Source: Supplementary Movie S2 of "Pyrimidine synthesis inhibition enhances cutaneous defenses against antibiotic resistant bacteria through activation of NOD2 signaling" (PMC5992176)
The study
The authors treat primary human dermal fibroblasts and skin explants with PALA, a small molecule that inhibits the pyrimidine synthesis enzyme CAD, and test its effects on skin cells and their defences against bacteria.

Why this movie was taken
It is part of the checks on whether the drug affects the host cells themselves. Normal adult human dermal fibroblasts (NHDF) were plated in a removable two-well culture insert. After 24 h the insert was lifted out, leaving a cell-free gap of nominally 500 µm, and fresh medium with 25 µM PALA was added. No bacteria are described for this assay. A companion movie (S1) shows untreated cells. Single panel, greyscale transmitted-light view (looks like phase contrast) on an inverted microscope; no fluorescent marker is described. One frame every 15 min for 27 h (109 frames). No clock or scale bar is visible in the frames seen.

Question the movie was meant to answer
How do fibroblasts bordering a cell-free gap behave over 27 h in the presence of PALA, for comparison with untreated cells?

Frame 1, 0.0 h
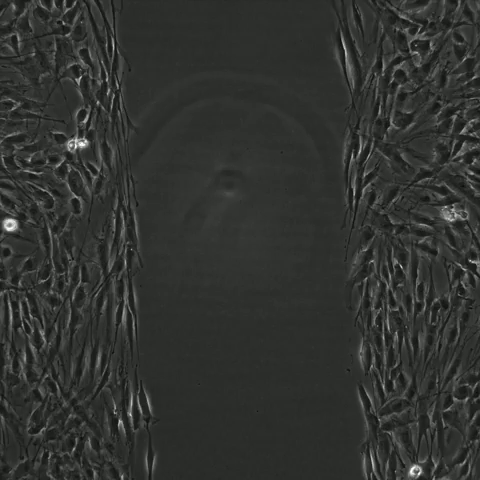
Two populations of normal human dermal fibroblasts face each other across bare substrate, and the removal of the insert has just given their border cells a free side. Fibroblasts are mesenchymal cells that make and remodel the dermal matrix. In other work, they enter such gaps as loosely connected individuals: actin polymerisation pushes out a lamellipodium, integrin adhesions grip the substrate, and myosin II pulls the rear forward, while contact with neighbours biases protrusion toward open space. Because the insert was lifted rather than the layer scratched, space is the main cue, with little injury signal.

PALA blocks the aspartate transcarbamoylase step of CAD, so it should lower UTP and CTP, limiting DNA and RNA synthesis, unless salvage compensates. It does not target the motility machinery directly, so the movie asks whether migration, and perhaps division, survives the drug.

For now the cells have barely responded. The gap holds no cells, and the border fibroblasts are slender spindles lying along the edge, probably aligned by the former wall, with only a few short processes reaching outward. Deeper cells are crowded, spread and more variably oriented. The few rounded, bright cells could be dividing, poorly attached or dying; one frame cannot distinguish these.

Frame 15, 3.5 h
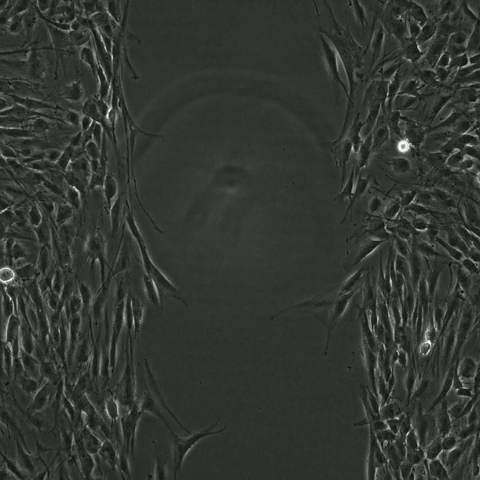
A few border fibroblasts have switched from lying along the edge to invading the gap, while most of their neighbours remain in line. At the lower left border, one cell moves out by about 1 h and becomes branched, with several protrusions, as if testing directions before settling on a front. On the opposite side, cells swing outward by about 1.8 h, then between roughly 2 and 3.5 h extend a thin, flat process more than a third of the way across. Protrusion therefore outruns the cell bodies, as expected if actin-driven extension and new adhesions come before myosin-driven rear retraction. Others peel off obliquely, still touching neighbours, which fits loosely connected mesenchymal migration.

Within the layers, rounded cells and bright doublets appear and go within an hour or so, favouring mitotic rounding and respreading over death for many of them. Early PALA has not prevented polarisation; any divisions were probably by cells already past S phase, so they say little about nucleotide depletion.

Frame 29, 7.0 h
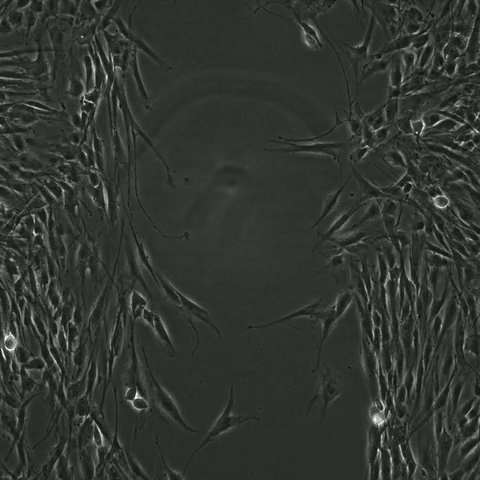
Invasion is spreading to more border fibroblasts, some now migrate alone, and division has begun inside the gap. The branched cell at the lower left has left the edge, its body advancing roughly 100 µm (scaled from the nominal gap), while still bearing several protrusions. On the opposite side, a compact cell leaves the border by about 5.2 h and flattens in open space. Further up, another spreads outward from 4.8 h and builds a long forked front by 7 h. The earlier long-process cell extends its tip only a little while its body stays near the border, so protrusion alone does not ensure translocation; rear adhesion or a neighbour probably holds it.

Mitosis is now clear. In the upper gap, a fibroblast that has moved out from the right border on a long trailing process rounds at 6.0 h, is a doublet by 6.8 h and two flattening daughters by 7.0 h. A left-border cell, round by 5.0 h, is a small pair by 5.8 h and respreads beside a neighbouring spindle; another at the lower left border is paired by 7.0 h. Seven hours of PALA therefore blocks neither motility nor mitosis, though existing nucleotide pools or DNA replicated before treatment could explain the latter.

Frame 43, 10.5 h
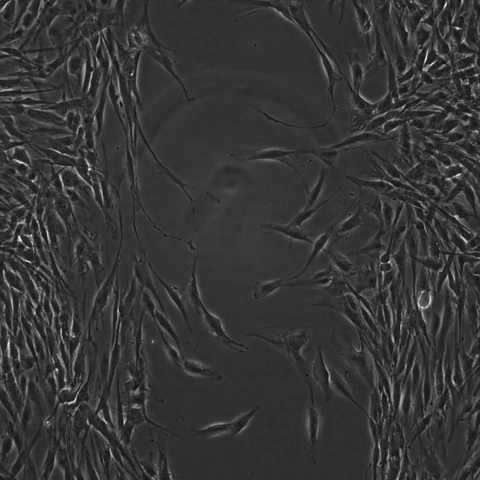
Gap filling continues to combine migration with division inside the gap. The lone branched cell at the lower left drew in its protrusions by 8.8 h and was a sphere by 9.0 h; by 9.8 h two cells were flattening in its place, and they now lie end to end. This is mitotic rounding and respreading, so a cell can pause locomotion, divide and repolarise after 10 h in PALA. It may still have been in late S or G2 when treated, so nucleotide supply is only partly tested.

The lower long-process "cell" held near the opposite border was probably two overlapping cells: they separate from about 8.2 h, and the process-bearing one moves its body toward a nearly stationary tip, suggesting rear release. Its tip almost meets a left-side fibroblast's, the first near-bridge. Above it, a bright sphere at 8.0 h is a doublet at 8.2 h and gives way to two spindles by 8.5 h, when a second doublet appears beside it, so some of the cells spreading individually there are newly born. Upper-left bodies mostly stay in line, though their thin processes persist.

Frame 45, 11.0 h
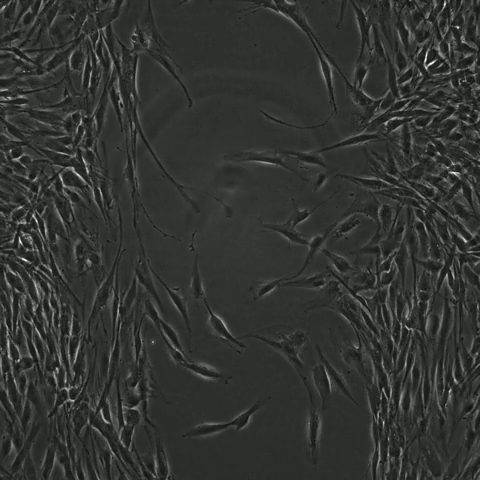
Fibroblasts in the gap are now resolving their contacts and attachments, and turnover of adhesions sets who moves. Near the lower right border, one cell frees its trailing process from the layer and shortens behind its body, consistent with myosin-driven rear release. Further up, two touching cells part by 11 h: the upper becomes compact and the lower puts out a new process. This fits contact inhibition of locomotion, though they could be daughters separating. The pair born in the lower gap stretches in opposite directions, so each has probably built its own front.

Protrusions are not all kept. One thin left-border process now looks beaded and discontinuous, its tip left behind, suggesting retraction or breakage, while a branch above it still advances. The first near-bridge now appears to be contact.

In the right layer, a bright rounded cell and a doublet lose their rounded form within 30 min, again fitting mitotic exit under PALA.

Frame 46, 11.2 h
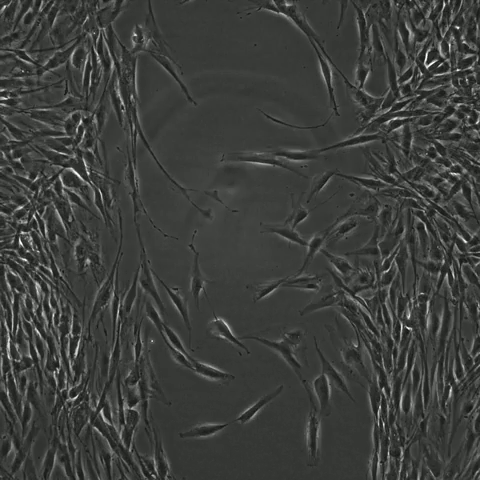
Fibroblasts in the gap are converting shared contacts into separate polarity, with tail release and front extension at different cells within one 15-minute interval. In the left-centre pair lying end to end, the lower cell pulls its rear into a rounded, fan-like mass and keeps only a thin strand to its partner. Such abrupt shortening suggests adhesion release under myosin tension. The daughters lower in the gap also draw apart: the right one loses its side protrusion and becomes a slim spindle, joined to its sibling by a fine thread, probably a retraction fibre or a lingering bridge.

At the right border a faint lamella consolidates into a pointed process, and the left-border branched process advances about 20 µm at its tips. Higher up, the recently compacted cell respreads to touch a neighbour, so its separation did not last, weakening the contact-inhibition reading.

The beaded process is still visibly separated from its tip, and the upper cell of the left-centre pair has reached up to touch that tip. Breakage, or thinning too fine to see, therefore remains the likelier reading, with the tip held in place by its own adhesion.

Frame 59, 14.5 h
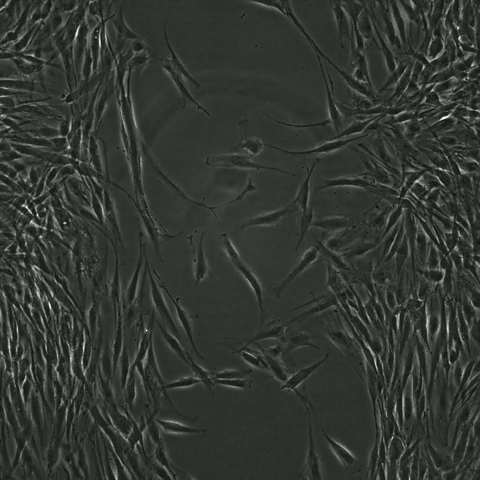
Division is now adding to the gap alongside migration, with at least three more mitoses completed inside it. The leading fibroblast of the lower-left chain becomes a bright doublet at 12.2 h and spreads into spindles by 13.0 h; the compact cell beside it becomes a doublet at 13.0 h and respreads by 13.5 h. That second cell's earlier shortening may therefore have been partly preparation for mitosis rather than purely rear release. A cell just off the upper left border rounds at 12.0 h, is a doublet at 12.5 h, and its daughters are spread by 13.0 h.

If S phase and G2 together last roughly 12 h, as is typical of human fibroblasts, these cells probably replicated much of their DNA under PALA, implying residual synthesis, stored nucleotides or salvage.

The lower sibling pair has parted: one joins cells near the right side, the other turns back to the left border. Isolated cells thus repolarise without consistently heading across the gap. A spindle now lies alone mid-gap, while large areas remain empty.

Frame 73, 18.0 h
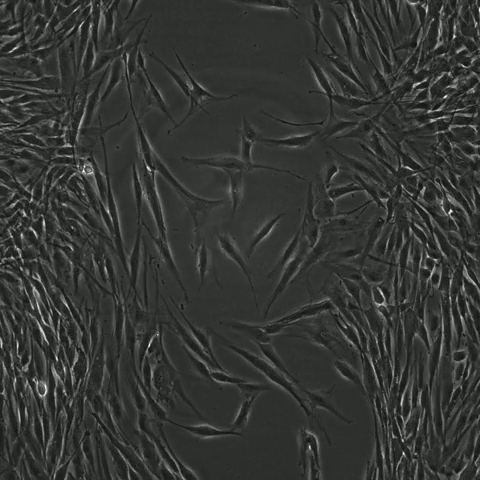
Left- and right-side fibroblasts now form a nearly continuous chain across the lower gap, while cells continue dividing both inside the gap and behind it. Early in the interval the left chain meets the central cluster; its members then lengthen into overlapping spindles linked to the right layer. This looks like individuals meeting and aligning, rather than a sheet advancing. One cluster member drops its contacts and retreats toward the right border.

Two gap cells divide together: one in the upper middle and one in the bridge round at 16.8 h, are constricted pairs by 17.2 h and two respreading bodies by 17.5 h. In the right layer, a cell rounds by 17.5 h and is replaced by a small pair at 18.0 h. With typical S and G2 lengths, these cells may have begun replication after PALA was added, strengthening the case for residual or salvaged nucleotides.

Contacts remain changeable: a small mid-gap cell leaves its lower neighbours and reaches a long transverse cell by 17.8 h. The two left-border processes have different fates. The upper, branched one thickens and ends in a broad lamella, whereas the lower, beaded one is drawn back by about 17 h as its cell elongates along the border.

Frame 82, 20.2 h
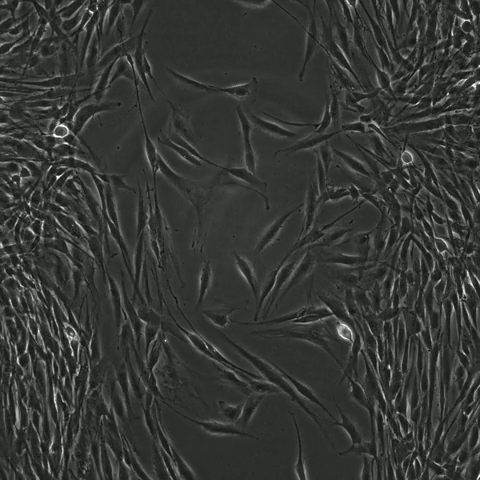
Mitosis remains frequent among the fibroblasts about 18 to 20 h into PALA, in the gap and along the right border. At that border, a flat cell rounds at 18.5 h, is a bright doublet by 18.8 h, and its two daughters are flattening at 19.0 h and elongated by 20 h. Another doublet above it respreads within 15 to 30 min. In the gap, the long transverse cell rounds at 19.0 h while keeping a thin process, is a doublet at 19.2 h, and by 19.5 h its daughters lie in line along its former axis. If S and G2 take about 12 h, these cells probably began S phase after treatment, favouring residual synthesis or salvage, though a slowed cycle cannot be excluded.

Migration still adds cover unevenly. Lower-gap fibroblasts pack into parallel, overlapping spindles, strengthening the bridge to the right layer, probably by contact guidance. The broad left-border lamella spreads downward and thins, while much of the upper gap stays empty. A bright cell near the lower right border, rounded since 20.0 h, has no visible outcome yet.

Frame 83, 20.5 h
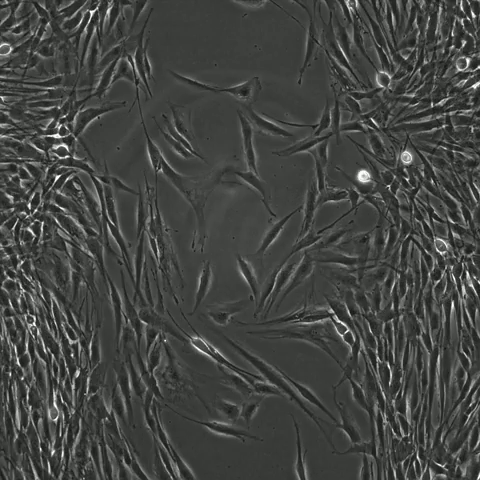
Several fibroblasts pass through mitosis at once, and one pending case resolves: the bright cell near the lower right border is now two touching, bright-rimmed cells, so its rounding was division rather than death. At the upper left border, the sphere seen at 20.2 h has given way to an apparent doublet, fitting cytokinesis.

Other cells are just rounding. Near the right border, a flat spindle disappears as a very bright sphere appears at one end of its former position, with a thin process nearby that may be a retraction fibre. Fast loss of adhesion and cortical actomyosin tension would do this; mitotic entry is likely, but detachment or death is not excluded. Two more cells round higher in that layer, while an already rounded one stays undivided.

In the gap, the cell bodies barely advance, but the link between the two daughters of the transverse cell gives way: one withdraws its tip and the siblings become separate spindles about an hour after respreading. Mitotic entry therefore continues after 20 h in PALA, though without the control its rate cannot be judged normal.

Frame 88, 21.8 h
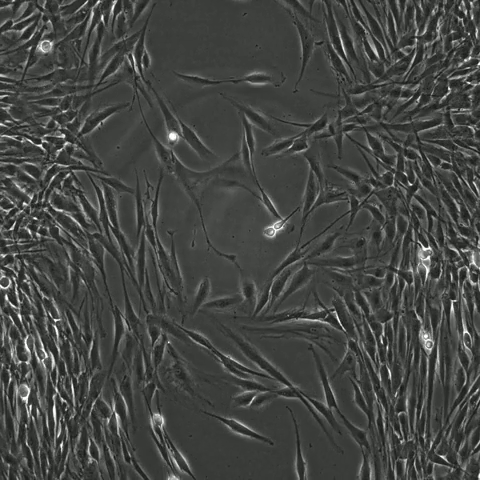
Fibroblasts are completing a cluster of divisions, and two rounded cells left unresolved at the right border prove mitotic. The very bright sphere there becomes a doublet by 20.8 h and its daughters are flattening by 21.0 h, so detachment or death is ruled out. The rounded cell above it also gives a pair. A bright spindle in the lower bridge rounds, divides and re-elongates between 20.8 and 21.2 h, restoring the bridge almost immediately. In mid-gap, a spindle retracts into a sphere by 21.5 h and is a doublet by 21.8 h, still holding a thin process, probably a retraction fibre that could guide respreading. Rapid cytokinesis and readhesion about 21 h into PALA argue against a general block in late mitosis.

Another sphere, among the upper-left gap spindles, has stayed undivided since 21.2 h; its fate is open. The broad left-border lamella has narrowed into a long process whose tip advances and turns, so that cell now favours a narrow front over broad spreading. The upper gap remains largely empty.

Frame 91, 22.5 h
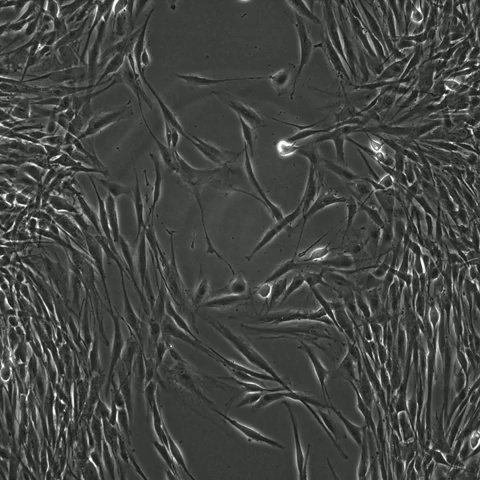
Fibroblasts are finishing one set of divisions while others begin to round, still without a visible block to cytokinesis at about 22 h of PALA. The mid-gap doublet flattens by 22.0 h, and its daughters elongate along the line of the process retained during mitosis, rejoining the right-side cells by 22.5 h. This supports the idea that retraction fibres and surviving adhesions guide respreading. The open upper-left sphere flattens and is replaced by two slim, adjoining bodies, so it probably divided. At the right border, a spindle shortens into an oval at 22.0 h, is a constricted pair at 22.2 h and has respread by 22.5 h, a division with only partial rounding visible.

Some 300 µm further up that border, a process-bearing cell has just contracted into a bright sphere, and cells beside the newly divided pair are also starting to round; their fates are open.

In the upper gap, one of two linked cells moves its compact body to its former front, leaving a longer thin strand behind. Lacking mitotic brightness, it is probably migrating, but that region stays largely empty.

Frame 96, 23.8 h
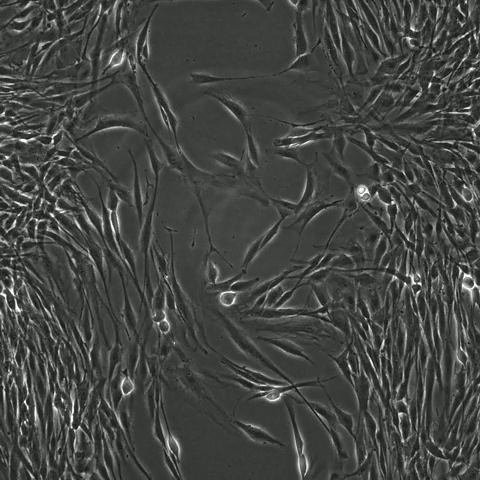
Fibroblasts are still dividing about 23 h into PALA and re-enter the lower bridge almost at once. The open sphere at the right border forms a bright cluster by 22.8 to 23.0 h and is replaced by two slim, parallel cells by 23.8 h, so it almost certainly divided. In the bridge, an oval cell rounds at 22.8 h and narrow spindles occupy its place by 23.2 h; a neighbour becomes a doublet at 23.0 h and flattens. This speed suggests that adhesion and cortical remodelling at mitotic exit remain intact. New doublets appear at both borders by 23.8 h, and another sphere in the bridge is unresolved.

In the upper gap, the compact cell respreads and joins the right-border cells, while its strand-linked partner shifts the same way, probably guided or pulled by that connection. Their movement is back toward the layer, so it redistributes cells without closing the gap, which remains open there.

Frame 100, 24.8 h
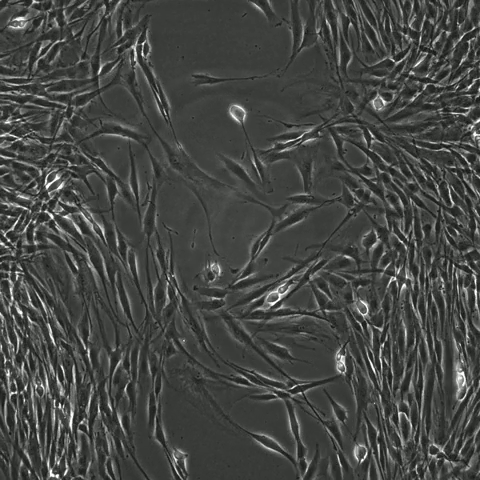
Fibroblasts are still completing mitosis nearly 25 h into PALA, within the gap and along both borders. The bridge sphere left open becomes a doublet at 24.0 h and two flattened bodies by 24.2 h, so it divided. Its neighbour rounds at 24.0 h, appears paired by 24.5 h and is respreading among short spikes, probably retraction fibres, at 24.8 h. At the right border, a flat cell at 24.2 h is a sphere at 24.5 h and a constricted pair at 24.8 h, showing how quickly cells can pass from rounding to cytokinesis.

This run of divisions may partly reflect fresh medium stimulating cells to enter the cycle a day earlier; if so, their S phase fell under PALA, again favouring residual synthesis or salvage.

In the upper gap, an arched cell has just drawn into a bright oval on a long trailing process; its fate is open. The strand-linked cell stays put while its partner moves along the border, weakening the idea that it was being pulled.

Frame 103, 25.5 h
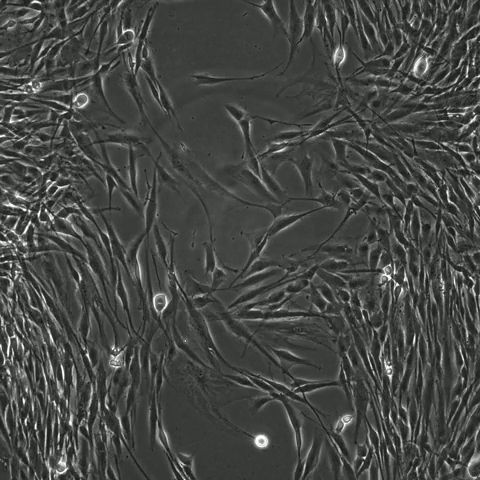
Fibroblasts in the gap are turning rounding into new, spread cells within minutes, and the open upper-gap oval proves mitotic. It is a doublet at 25.0 h, two flattened bodies by 25.2 h, and at 25.5 h its daughters lie in line along the process kept through division. One now occupies the advanced position and the other leads back to the right-side group, again suggesting that retained adhesions guide respreading. The spiky mid-gap pair has also become two slim cells, confirming division.

Near the lower right border, a spindle detaches most of its body into a sphere by 25.0 h and is a doublet by 25.5 h. In the right layer, another cell goes from oval to doublet in 15 min. Cytokinesis thus still works after 25 h in PALA.

A rounded cell at the left border shows a faint central band, possibly a metaphase plate. The lower-gap spindle has just become a very bright sphere, its fate open. The upper gap remains largely empty.

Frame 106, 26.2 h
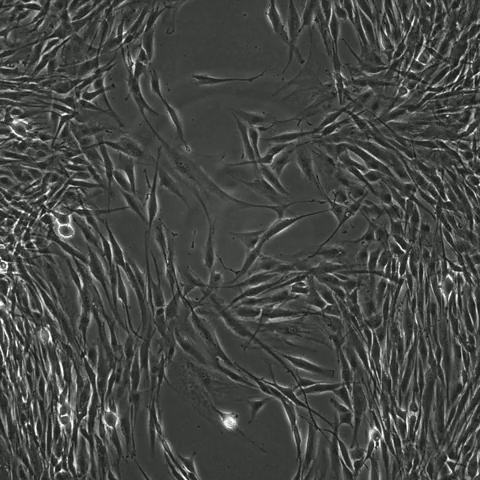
Fibroblasts are still passing smoothly from metaphase into cytokinesis after 26 h in PALA. The left-border cell with the central band is a constricted pair at 25.8 h and flattening daughters by 26.0 h, supporting the metaphase-plate reading. Deeper in the left layer, a cell rounding at 25.8 h is a doublet by 26.2 h, and in the upper right layer an oval cell divides by 26.0 h and respreads within 15 min.

The lower-gap sphere has not clearly divided. It shifts along its process toward a large flat cell, fastest between 25.8 and 26.0 h, leaving a thin strand behind. Probably a tethered, weakly attached cell is being drawn in by tension; it is now irregular, so late mitosis, respreading or blebbing all remain possible.

In the upper gap, the strand-linked cell shortens its strand and loses contact with the right border without moving its body, while an upper-left spindle advances along the gap. Little cover is added there.

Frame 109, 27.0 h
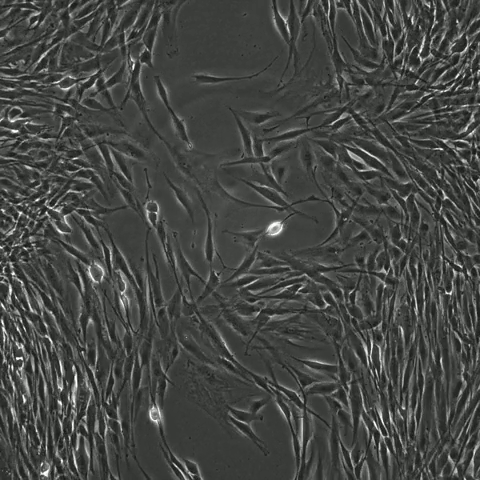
Fibroblasts are still dividing at the end of the 27 h recording. The lower-gap sphere flattens by 26.5 h, and by 26.8 h two spread bodies lie in its place beside the older triangular neighbour. It therefore probably divided, making late mitosis and respreading a better reading than a weakly attached cell being drawn in. A left-gap spindle and a cell in the left layer round by 26.5 h and are paired by 27.0 h, while the 26.2 h left-layer doublet flattens within 15 min. A mid-gap spindle has condensed into a bright body on retained processes, and two left-side cells are newly rounded; their fates stay unknown.

Over 27 h, PALA-treated fibroblasts kept polarising, migrating and dividing. They cover more than 90% of the lower-middle part of the gap, but only about half at each end: an opening remains at the bottom as well as at the top, where the isolated cell only lengthens its process. Residual synthesis or salvage probably supports this, but only the untreated movie can show whether the rates are normal.

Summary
Dermal fibroblasts filled the gap as individual migrating cells, joined by new cells born inside it. At 0 h, slender border cells lay along two facing edges. By 3.5 h a few had polarised outward, extending thin processes ahead of their bodies, consistent with actin-driven protrusion followed by adhesion-limited rear release. By 11.0 h many were detached or loosely linked in the gap, and contacts and fronts were often reversed. The first clear division within the gap came at 6 to 7 h, in the upper gap; others followed at about 8 to 10 h, 12 to 13.5 h and 16.8 to 17.5 h. Frequent divisions, in the gap and both layers, were seen from about 18 h to the end, many daughters respreading within 15 to 30 min. A chain spanned the lower gap by 18.0 h and thickened into overlapping spindles. Cells covered roughly a third of the original gap at 10.5 h, half at 18 h and about 70 to 75% at 27 h, with open patches at the top and bottom. PALA limits new pyrimidine synthesis, so stored nucleotides, residual synthesis or salvage probably sustained division.

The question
With 25 µM PALA, border fibroblasts polarise, invade the gap as loosely connected cells, divide and partly bridge it within 27 h. The 0 h, 11.0 h, 20.2 h and 27.0 h frames show this progression; 23.8 h shows several dividing cells. The untreated movie shows the same behaviour: single cells lead, some divide in the gap, and bridges form with holes left between them. Untreated cover is higher, about 19% against 11% at 3.5 h, 66% against 54% at 18 h and 87% against 73% at 27 h. However, the untreated gap starts about 9% narrower and its layers look denser; per unit of border length, the area newly covered at 27 h is about 92% of the untreated value. PALA therefore causes no gross failure of migration or division here, but with one field each, a modest slowing can be neither shown nor excluded. No widespread detachment or death was evident, though rare deaths in crowded layers could be missed. Because cells also divide in the gap, cover alone does not measure migration, and division rates were not compared. Nor does the movie show how strongly CAD was inhibited.

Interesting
First, division persists beyond 24 h of PALA. Other work is divided: a review (PMC2222738) cites one human fibroblast line in which PALA lowered nucleotides and caused a reversible, p53-linked G0/G1 arrest, but reports no growth arrest in a normal fibroblast line unless nucleoside uptake was blocked. Uridine salvage from serum or incomplete inhibition could therefore explain it. I am confident of the divisions, unsure of the cause. Test with EdU pulses, UTP/CTP measurements and dialysed serum with or without uridine, alongside untreated cells.

Second, several rounded cells keep a thin process, and daughters respread along it or along the mother's axis (transverse cell, 19.0 to 19.5 h; mid-gap, 21.5 to 22.5 h; upper gap, 24.8 to 25.5 h). In other cells, retraction fibres act as a memory of interphase shape that guides respreading (PMC7614879). Here this may set the first polarity of cells born in open space, though siblings can later part; moderately sure. Test by imaging integrin and actin, cutting the process by laser and comparing daughter direction.

Third, a very broad, flat cell in the lower left gap, among slender dividing neighbours, can be followed from about 16 h to 27 h, widening without any visible division. It could be senescent, polyploid, myofibroblast-like or simply well spread; low confidence in the cause. Test with p21, DNA content and α-smooth muscle actin staining, comparing frequency with and without PALA.

